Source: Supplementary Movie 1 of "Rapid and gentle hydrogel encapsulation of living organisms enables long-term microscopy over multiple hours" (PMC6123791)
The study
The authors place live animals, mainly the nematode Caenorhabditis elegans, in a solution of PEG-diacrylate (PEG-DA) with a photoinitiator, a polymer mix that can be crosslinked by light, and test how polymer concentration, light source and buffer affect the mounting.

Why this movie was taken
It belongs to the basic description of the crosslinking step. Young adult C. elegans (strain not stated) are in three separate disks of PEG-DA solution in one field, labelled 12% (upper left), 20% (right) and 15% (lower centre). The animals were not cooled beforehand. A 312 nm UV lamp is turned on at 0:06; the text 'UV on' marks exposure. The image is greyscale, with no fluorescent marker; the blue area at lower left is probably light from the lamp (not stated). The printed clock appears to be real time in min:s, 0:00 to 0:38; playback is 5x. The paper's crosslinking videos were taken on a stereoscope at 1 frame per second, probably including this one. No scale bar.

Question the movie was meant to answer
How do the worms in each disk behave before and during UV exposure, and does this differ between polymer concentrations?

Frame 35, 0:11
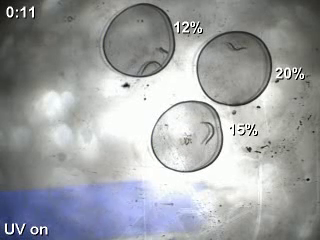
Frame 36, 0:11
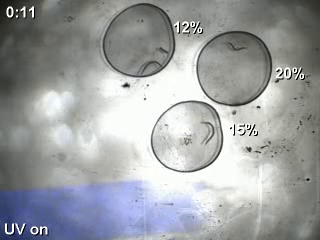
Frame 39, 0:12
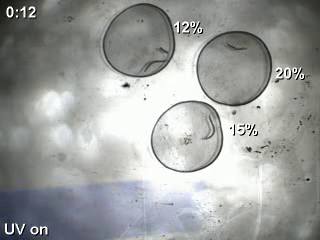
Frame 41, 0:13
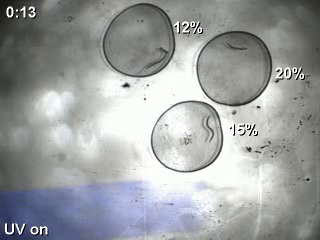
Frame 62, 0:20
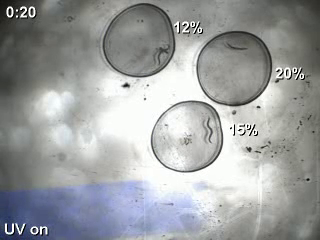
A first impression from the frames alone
Travel is lost several seconds before bending, and a shorter-wavelength pose is fixed in place. After travelling along the rim at every earlier step, the 15% worm stops advancing at about 0:11 but keeps changing shape until about 0:15. It then lies in a wave with more, shorter bends than its swimming C and S poses. In other work thicker fluids shorten the undulation wavelength, so the worm may record a brief viscous stage between liquid and gel. Bending without travel is not what simple thickening predicts, because undulators usually still advance in viscous fluid. A soft network that yields elastically and springs back could allow bending without slip. Buckling in setting gel is another possibility.

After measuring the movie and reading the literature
One worm stops travelling before it stops bending
In one of three worms filmed while a gel set around it, forward travel ended about six seconds before bending did and a low three-bend wave was trapped, which fits a thickening liquid but was not clearly repeated in the other two worms and cannot be explained further at one picture per second.

The limits come first. The movie shows one worm per concentration at one exposure per second (Methods). No viscosity, elasticity or beat frequency can be measured, no usable tracers were found, and there is no UV control without initiator. The cause is therefore inferred.

What is seen is clear for the 15% worm. In 11 of 11 steps up to 0:11 it moved 8-14 pixels a second; in the next six it moved 1-2. It kept making large shape changes to 0:15 and small ones to 0:17-0:18. Its single large bend became two, then three smaller bends, which were fixed. None of its 11 earlier poses had three bends.

The full pattern holds clearly in 1 of 3 worms. The 20% worm showed no extra bends: two at 0:11, as at 0:08 when swimming, and one when fixed. The 12% worm ends with perhaps three bends, but debris lies across it. Its late travel was also no slower than its travel before UV. Indeed, before UV both the 12% and 20% worms bent for seconds while moving 1-3 pixels a second, so bending without travel is not itself a sign of gel.

A ring near each rim, probably the gel edge shown in Fig. 1e, appears at 0:12 in 20%, 0:14 in 15% and 0:15-0:17 in 12%. In the 15% disk travel is lost before this sign and bending after it.

The simplest account, about 65%, is a worm in thickening fluid whose gait changes in the known way before gel traps it. Shorter waves at higher viscosity are published, and the authors say of this movie that viscosity rises until gelation. The reader's argument that a thick fluid should still allow travel is weak: a rough estimate predicts about one pixel a second for so small a wave (converted from slip, using an aliased wave speed). Against this account stand the backward drift of 3.7 pixels and the 20% worm.

A turn or light response is possible, about 18%; the authors note that comparable light alters locomotion. A soft elastic stage is possible, about 12%, helped by the partly recovered drift but opposed by bends lying 7-8 pixels away at 0:14. Buckling is unlikely: disk radius stayed constant within 0.1 pixel and the wave shrank.

The source paper scores only the end of motion (Fig. 2; Supplementary Fig. 2; Methods). What remains new is one unreplicated sequence: travel lost, then bending lost.

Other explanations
1. Voluntary turn, pause or light-evoked change at 0:11-0:12 (about 18%, may act together with thickening). For: hooked pose at 0:11; backward drift; 20% (1.0-1.8 px at 0:05-0:06) and 12% (0.8-2.8 px at 0:03-0:06) worms bent without travel before gelation; the source paper itself says wild-type worms respond through LITE-1 to exposures comparable to photoencapsulation with altered speed. Against: the 15% worm travelled through 5 s of UV, and travel did not resume; a three-bend wave is not needed for a turn. Untested: UV without initiator.
2. Soft elastic stage that allows bending without slip (about 12%). For: bending for about 6 s with near-zero net travel; similar apex positions at 0:13, 0:15, 0:17 (y 26.4, 25.2, 26.8 px); drift partly recovered. Against: at 0:14 bends lie 7-8 px away, so no fixed groove; no recoil of the medium seen.
3. Buckling by gel shrinkage (about 2%). Now tested: disk radius is constant within 0.1 px (15%: 34.42 to 34.40 px), and amplitude falls rather than grows. Internal shrinkage is not excluded.
4. Artefact (repeats, drift, shadow): about 1%, checked in checks.

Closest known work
PMC4277086 (opened, passages), nearest: period rises and wavelength falls with dextran viscosity, and earlier work it cites found gradual changes. Same: shorter waves under load. Differs: steady media, many worms.
PMC6123791 (source, opened): same movie; viscosity rise and arrest times, no wave shape.
PMC9637769 (opened, passages): same worm crossing from 65% to 30% dextran; frequency rises. Differs: opposite direction, no gel.
Not opened (abstracts only): PMC2430527, agar posts; PMC5839568, hydrogel-microbead mounting; PMC4361863, elastic fluid slows an alga.
Left as new: only the within-animal sequence during setting, travel lost, then bending lost, in 1 worm.

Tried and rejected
My earlier draft said the many-bend pose recurs in 20% at 0:11 and clearly in 12%; guided traces do not support the first and only weakly support the second, so both were withdrawn. Raw frame differences were spoiled by repeats. Midlines at frames 35 and 38 (15%) joined worm and shadow; that at frame 54 (12%) failed. Tracer search in the 15% disk found none usable. Disk shrinkage: none seen. Apparent body shortening of 8-10% not interpreted: smoothing and tilt can cause it. Beat frequency and wave direction not measurable at 1 fps.

